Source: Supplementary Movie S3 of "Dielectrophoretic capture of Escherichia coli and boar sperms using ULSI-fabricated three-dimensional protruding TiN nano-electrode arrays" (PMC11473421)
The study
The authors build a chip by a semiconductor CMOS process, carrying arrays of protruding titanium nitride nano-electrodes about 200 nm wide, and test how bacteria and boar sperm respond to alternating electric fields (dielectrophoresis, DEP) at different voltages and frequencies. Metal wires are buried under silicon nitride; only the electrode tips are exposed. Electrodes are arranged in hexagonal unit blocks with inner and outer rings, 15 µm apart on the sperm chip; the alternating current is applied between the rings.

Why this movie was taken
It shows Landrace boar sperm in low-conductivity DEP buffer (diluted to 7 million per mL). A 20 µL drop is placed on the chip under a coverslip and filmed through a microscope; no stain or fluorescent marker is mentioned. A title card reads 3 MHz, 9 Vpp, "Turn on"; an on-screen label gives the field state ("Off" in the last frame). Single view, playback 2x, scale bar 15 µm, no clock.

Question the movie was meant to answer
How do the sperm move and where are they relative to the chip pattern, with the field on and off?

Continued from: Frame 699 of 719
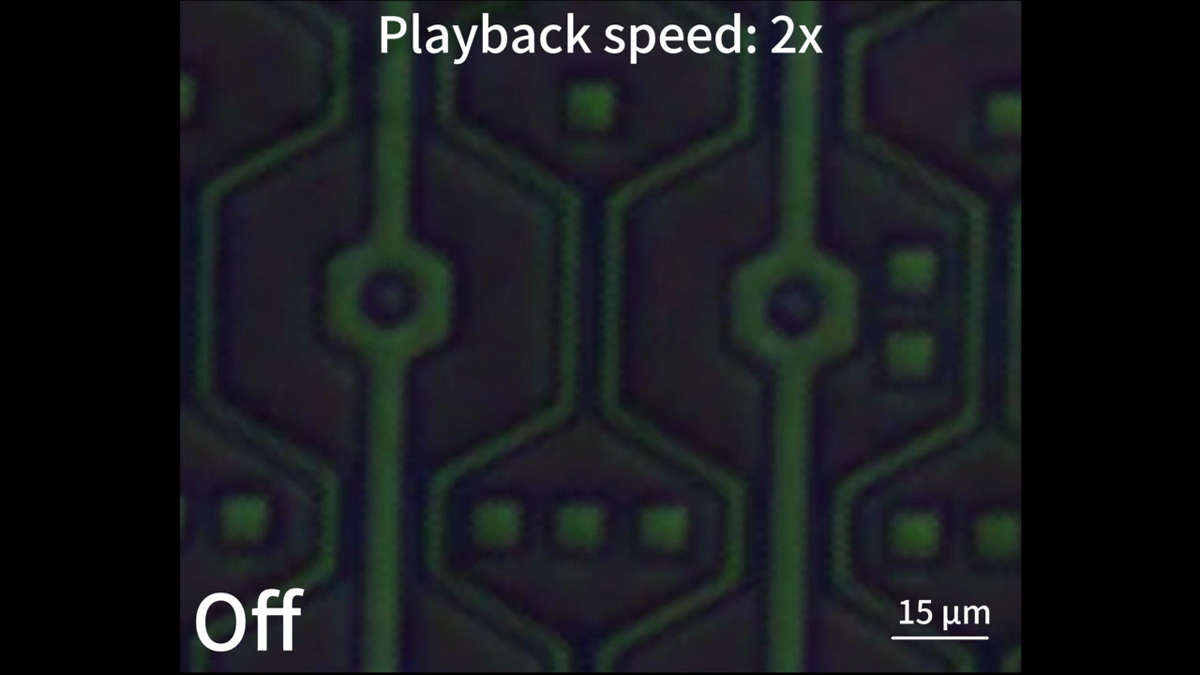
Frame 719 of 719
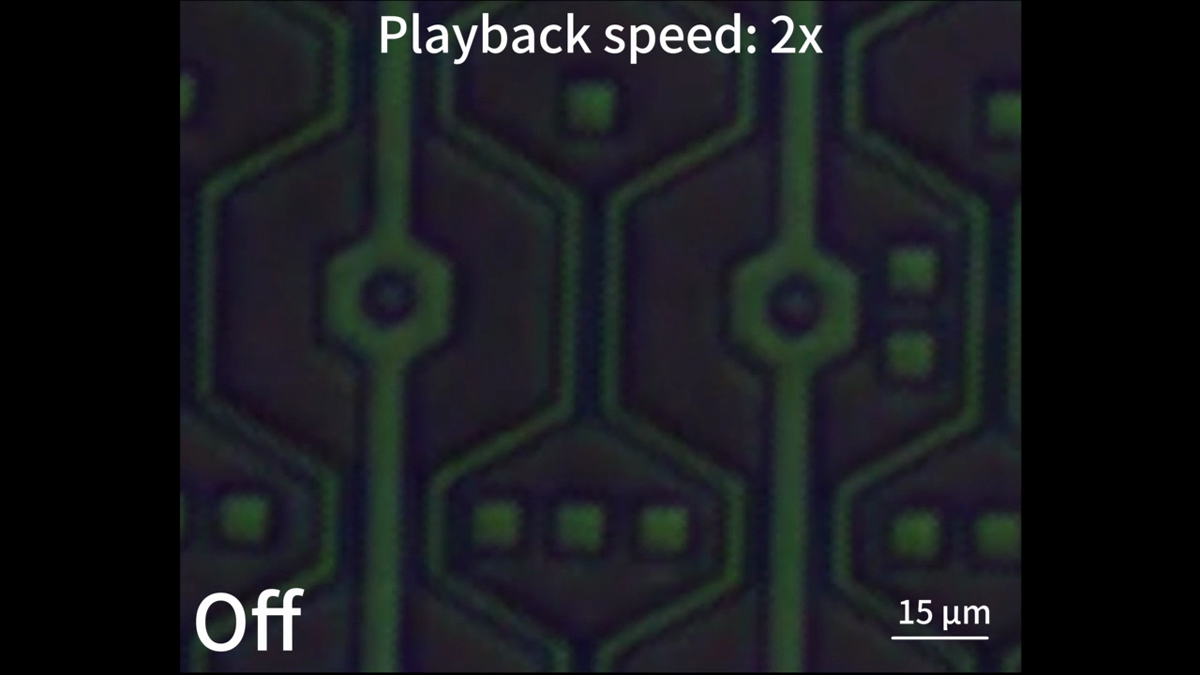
The sperm do not clearly return to this part of the chip before the movie ends: with the field still off, no head or flagellum can be followed near the rings, wires or pads. One or two faint marks near the upper left appear for single views and could be a cell passing high above the focus, or noise. The marked cell has probably stayed above the shallow focus or beyond the view.

This is the emptiest stretch so far. Before the field, two or three sperm were in view for much of the time, so the quiet surface might look like release, or like loss of cells from the area. At this dilution, a gap between visits over so short a stretch is expected by chance. It does support the view that no sperm was left stuck on these electrodes.

Showing release would need many cells followed continuously, with dwell times near the tips compared between field on and off. Whether the departed sperm kept swimming normally, or had intact membranes, remains unknown.

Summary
Boar sperm swim by dynein-driven flagellar bending. At 3 MHz, a field in dilute buffer should polarise them, probably drawing them toward the electrode tips, where the field is steepest. Before the field (frames 47-117), at least three motile sperm were already turning over the chip, and one hovered by an outer-ring corner at the edge of the view for about 25 frames. With it on (119 to about 593), one sperm crept along the lower unit's outer ring while rotating (119-177), and a cell turned in the right unit's gap between its rings (217-293). Two sperm met there and at the junction (231-233, 309-313), so the marked cell's identity is uncertain. From about 353 it stayed by the upper paired rings. There (443-473) its denser end kept within about 5 µm or so while the flagellum swung round. Frames 519 to about 583 replay 441-473 at half pace, so they add no new event. With the field off (595 onward), the cell went on turning for about 25 frames at this slower pace, then lay with a trailing tail over the paired rings (621-633), moved to the left unit's upper corner (647), lingered by the upper pad (657-675) and left past the upper edge (about 687). Weak attraction opposed by flagellar thrust is my best reading, but surface circling also fits.

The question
The movie answers this partly. With the field on, a marked sperm stayed close to the outer rings, turning about its denser end, while several others crossed the same electrodes and left. There was no mass gathering. With the field off, that sperm, if the same one, did not leave at once but moved through two neighbouring units and out of view. This is compatible with reversible DEP restraint, and in the same group's later work hovering and spinning on an electrode count as capture (PMC11983159). It is not proof: before the field, a sperm hovered just as closely by an outer ring; the marked cell shifted off the border while the label still read "On"; and cells met and may have swapped. The replay and the change of pace also mean that speeds in the two parts cannot be compared frame for frame.

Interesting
First, the marked sperm rotated about its denser end at the ring border, with its flagellum pointing in many directions (359-391, 443-473). The head may be held by the tips while the tail drives rotation. Confidence: moderate for rotation about the denser end, low that DEP causes it. Faster, sharper imaging of motile and immobilised sperm at several voltages, with unpowered controls, would separate these.

Second, sperm differed under one field: the marked cell stayed, another looped widely round the left inner ring (345-395), and others crossed unhindered (139-173, 263-281, 423-443). Motility and height above the tips could both explain this. Confidence: moderate for the difference, low for its cause. Tracking speed, height and dwell time for many cells would test it.

Third, the marked cell turned and travelled after exposure (595-687), suggesting that flagellar beating survived. Confidence: moderate, because identity and flow are uncertain. Motility analysis, membrane-integrity and acrosome staining, and mitochondrial potential, compared with unexposed sperm in the same buffer, would show whether function is preserved.

